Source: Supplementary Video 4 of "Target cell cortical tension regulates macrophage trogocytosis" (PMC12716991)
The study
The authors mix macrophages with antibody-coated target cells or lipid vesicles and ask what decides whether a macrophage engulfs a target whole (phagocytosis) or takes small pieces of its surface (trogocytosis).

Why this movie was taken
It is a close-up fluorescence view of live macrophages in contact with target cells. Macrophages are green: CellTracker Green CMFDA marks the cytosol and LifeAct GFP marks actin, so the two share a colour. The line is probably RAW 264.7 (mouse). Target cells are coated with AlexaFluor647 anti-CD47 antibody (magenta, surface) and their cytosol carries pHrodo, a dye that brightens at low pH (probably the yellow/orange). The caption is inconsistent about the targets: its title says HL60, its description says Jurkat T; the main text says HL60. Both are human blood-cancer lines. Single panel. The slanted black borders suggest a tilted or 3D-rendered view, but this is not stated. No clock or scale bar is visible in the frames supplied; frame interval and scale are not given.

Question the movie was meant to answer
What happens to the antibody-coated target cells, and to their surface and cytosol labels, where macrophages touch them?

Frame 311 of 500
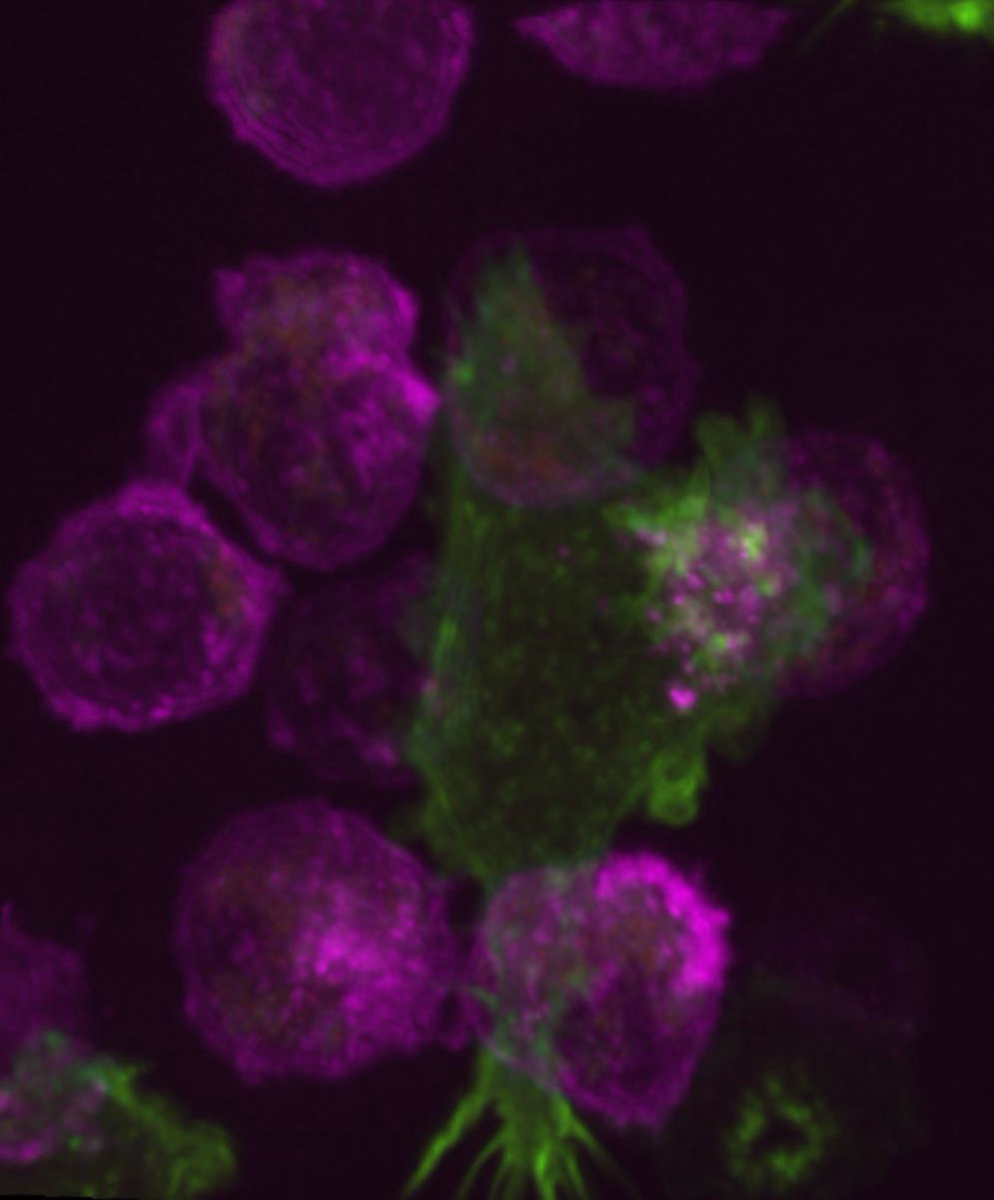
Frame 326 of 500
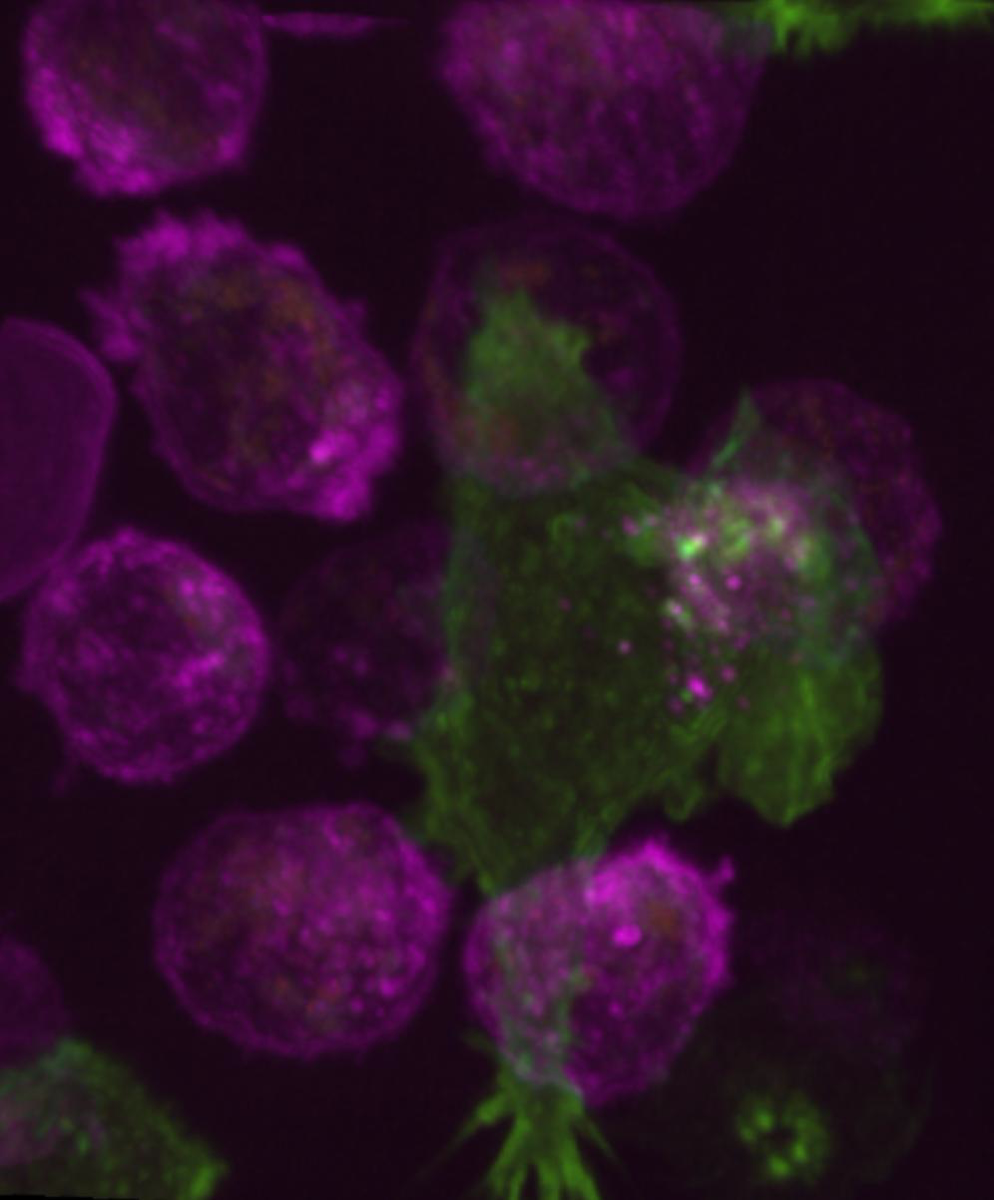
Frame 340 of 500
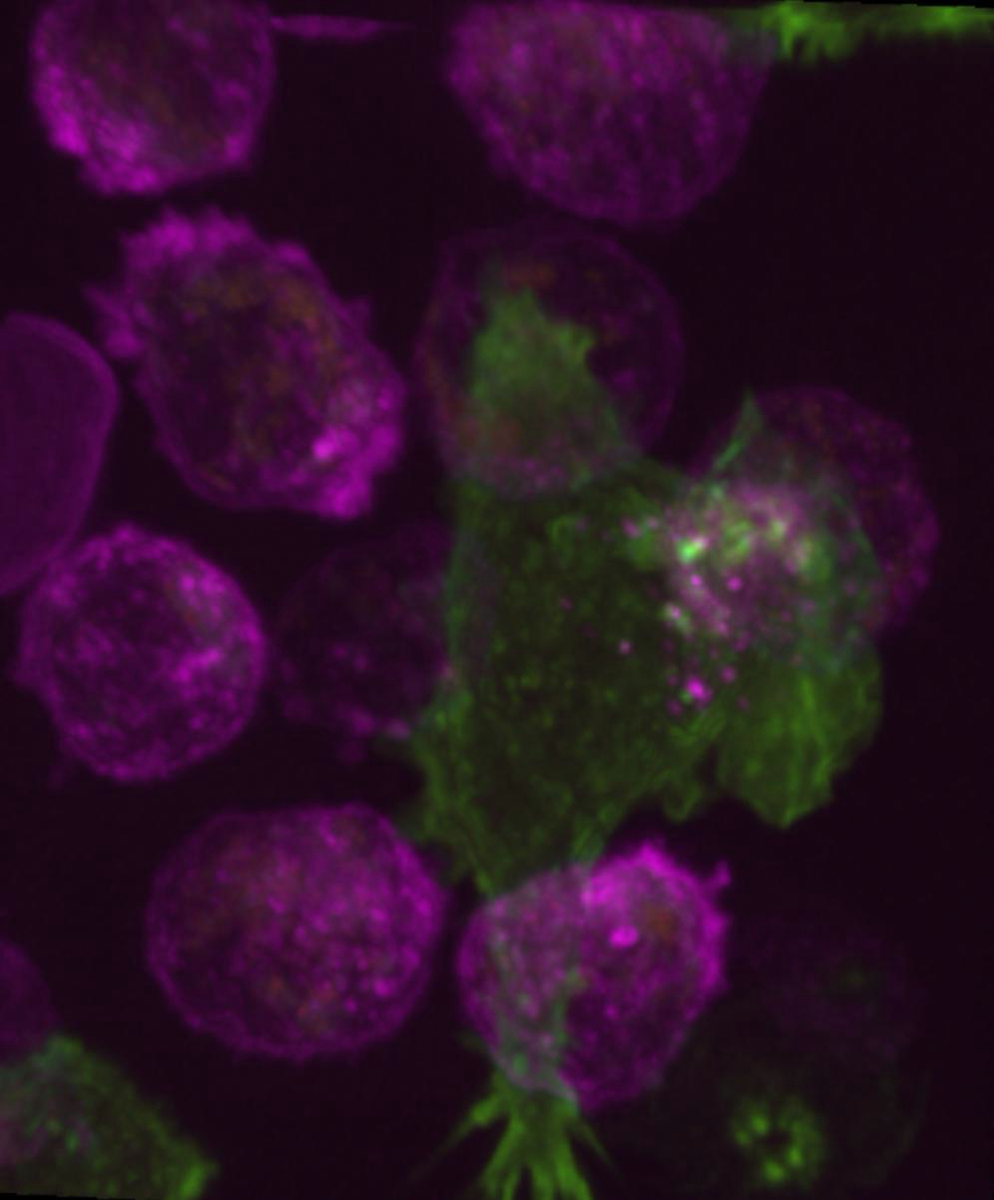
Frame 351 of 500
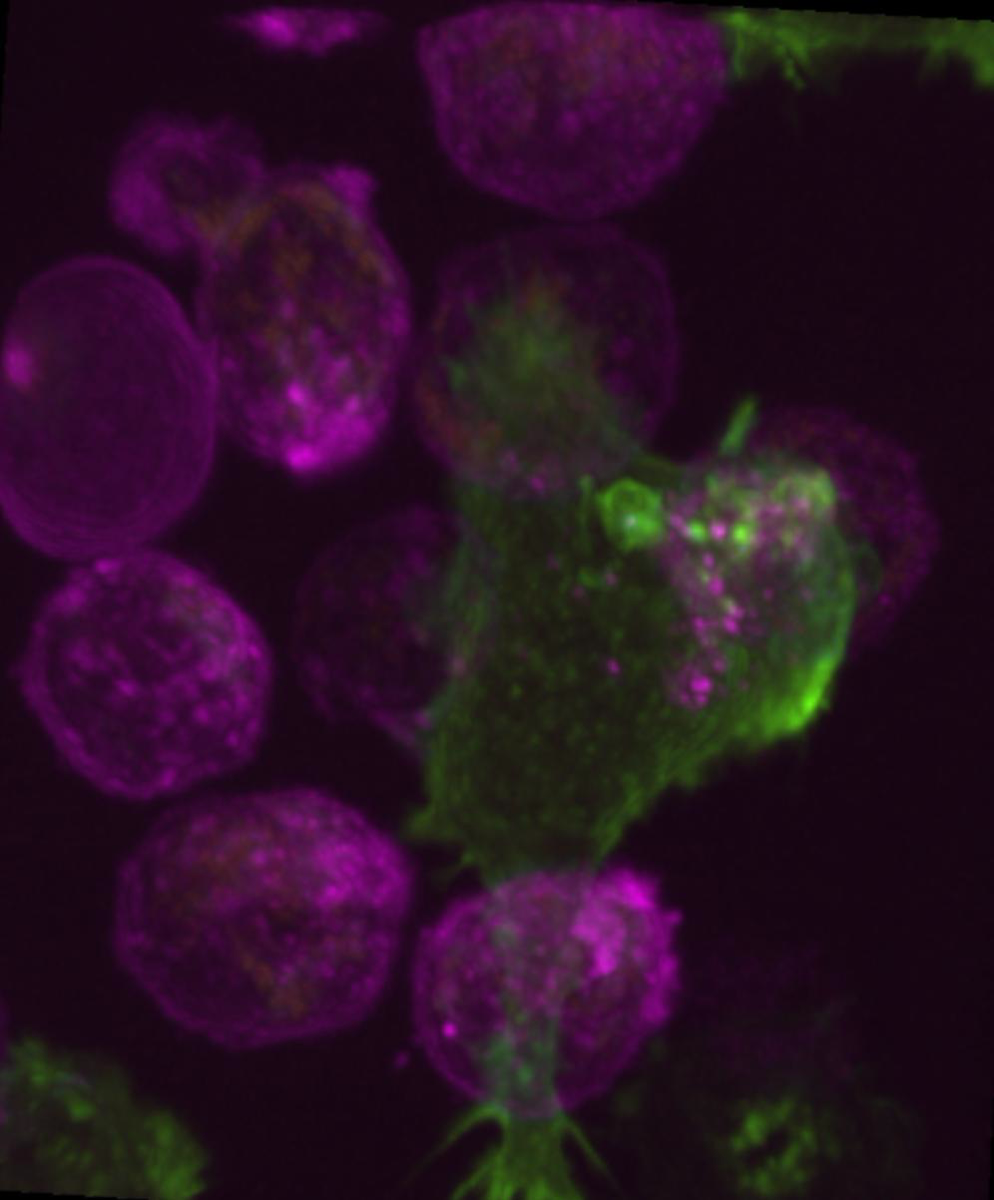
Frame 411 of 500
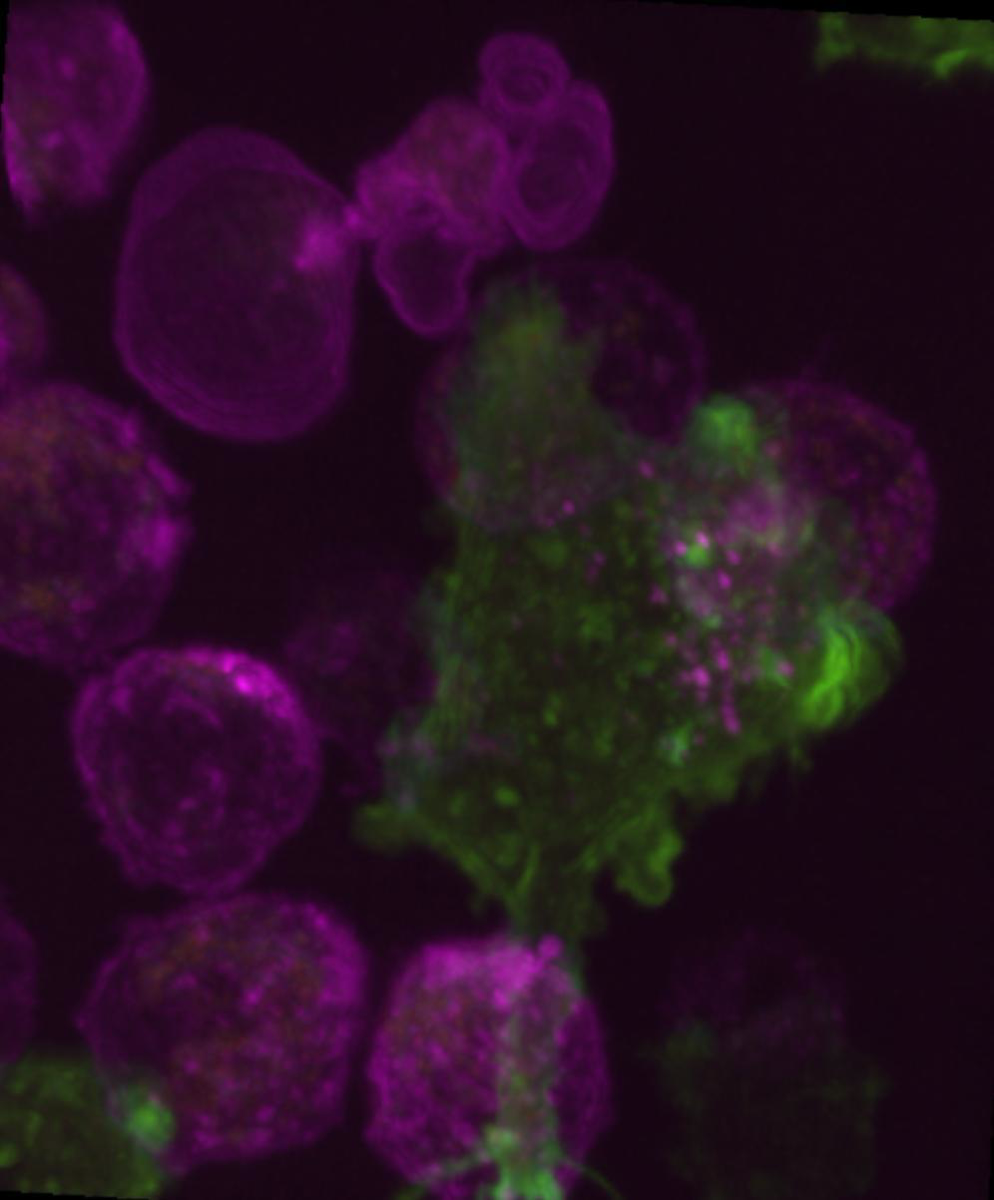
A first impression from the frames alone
An actin ring surrounds one anti-CD47 dot, then shrinks and disperses. Seen: a bright hollow LifeAct/CMFDA ring encloses an antibody dot in projection near 342-351. It later shrinks and is lost while small antibody dots remain nearby. Inference: this sequence would fit a single bite captured in a miniature cup that then sheds its actin coat, so trogocytosis could reuse phagocytic cup machinery at small scale. A ruffle or macropinocytic cup that happens to overlie a dot is the main alternative, since other hollow lobes nearby contain no antibody.

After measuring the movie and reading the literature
Actin ring probably only overlies antibody dot
In one macrophage, the one flagged actin ring seems to surround an antibody dot, but when the 3D picture tilts slightly the dot and ring move differently, so they probably lie at different depths, and antibody dots were already there before the ring appeared.

First, what could not be tested: no z-stacks are supplied, the ring's later stages are shown frozen, and nothing imaged reports closure or scission. One test leans against my reading: across the movie, 10 of 18 automatically found rings have an antibody dot within their margin, against 6.7 expected by local chance. The conclusion below is therefore about one ring in one macrophage.

A macrophage nibbling an antibody-coated cell might build a tiny phagocytic cup for each bite. The first reader thought one had been caught: an actin ring around an antibody dot that shrank and left the dot behind. The ring is real. Its enclosure of the dot is not supported.

Frames 341-382 are four time points, each held or slowly tilted. A hollow ring appears, then a small blob, a faint blob, and only dots. Intervals are unknown and identity is inferred. Even in projection the dot lies over a bright lobe, while the hollow has background antibody signal.

The tilt gives depth information at one of those time points. Ring walls move 3.5-4.2 px vertically and the lobe 4.5-4.9, but the dot moves 1.84. With in-plane motion fitted out, the dot shifts 0.9 px, like its two neighbours at 0.9-1.1, against 2.8-4.5 for ring and lobe. Fitting either colour alone gives the same gap. Nearest green-antibody pairs are a poor control, since only 1 of 5 agrees. A better one is that dots beside 3 of 3 other rings with small tilts move with their rings, while this dot does not. The same control means that genuine actin-antibody association at the contact is not ruled out elsewhere.

Two dots already occupied this place one time point earlier, before the ring. A ring-sized disc in this strip covers a dot 42% of the time.

The likeliest account, at about 78%, is a short-lived actin structure passing over a deeper punctum. That it is a ruffle or macropinocytic cup is inferred from its look and from published macrophage imaging, not shown. A deep cup with the dot at its base stays possible, at about 10%.

The source paper proposes that local cups pinch off soft membrane, but cites this video only for multiple bites; none of the nine figures viewed shows a ring around a bite. Earlier work in this macrophage line found submicron puncta and near-loss of transfer without actin polymerisation. Nothing new is demonstrated here, so interest is low.

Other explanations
1. Small phagocytic cup around one bite, then uncoating (about 10%). For: order ring, blob, dots; census excess; dots co-moving with other rings. Against, for this ring: parallax, empty hollow, dots present first. Only a cup several micrometres deep with the dot at its base fits.

2. Transient actin on an already internalised bite (about 5%). For: dots precede the ring. Against: a coat should tilt with its dot, and does not. Mechanism recalled, no paper read; two searches found no direct paper.

3. Channel or rendering artefact causing the parallax difference (about 5%). For: of 5 other green/blue pairs within 7 px only 1 agrees (0.23 px) and 4 differ by 1.2-2.8 px, in both directions. Against: the differences have no common sign; green and blue have the same median in-plane residual (0.003 and 0.015 px) and separate fits agree; 3 of 3 other rings move with their dots; red, which also carries antibody signal, roughly follows blue.

Remainder (about 2%): other.

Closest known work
Nearest opened: PMC12716991 (source): proposes small Fc-receptor cups that pinch off bites; no imaged ring per bite.
PMC3022012 (opened by passages): same macrophage line, antibody-coated B cells; submicron puncta taken up, and disrupting actin polymerisation nearly eliminates transfer. The passages read show no actin ring per bite.
PMC8355319 (opened by passages): 3D imaging of macrophage ruffles forming macropinosomes, including closure of circular ruffles. Similar kind of structure to the ring; no opsonised target in the passages read.
PMC7616836 (opened by passages): review of actin cups and rings.
PMC5524646 (not opened; abstract): tunnels and trogosomes in Entamoeba.
Left as new: nothing demonstrated. An actin cup closing on a single bite in macrophages was not found in these papers, and this movie does not show it either.

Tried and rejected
Continuous-time reading: rejected, 4 displayed time points. Green bleed as the dot's source: rejected, blue does not rise with green (slope -0.02). Pure zoom: in-plane linear field fitted out, gap remains. Global channel mismatch: not found. Pairing nearest green and blue peaks as a control: weak, 1 of 5 other pairs agrees. Movie-wide chance explanation: not confirmed, 10 of 18 against 6.7 expected. My earlier wording that other hollow lobes lack antibody: narrowed, 8 of 18 found rings have no dot within the margin and 10 have. Depth test in the large-rotation views (starts 176, 266; 4 rings): unusable, low tracking correlation (mostly below about 0.91) and tens of pixels of motion; starts 226, 356, 376: frozen.

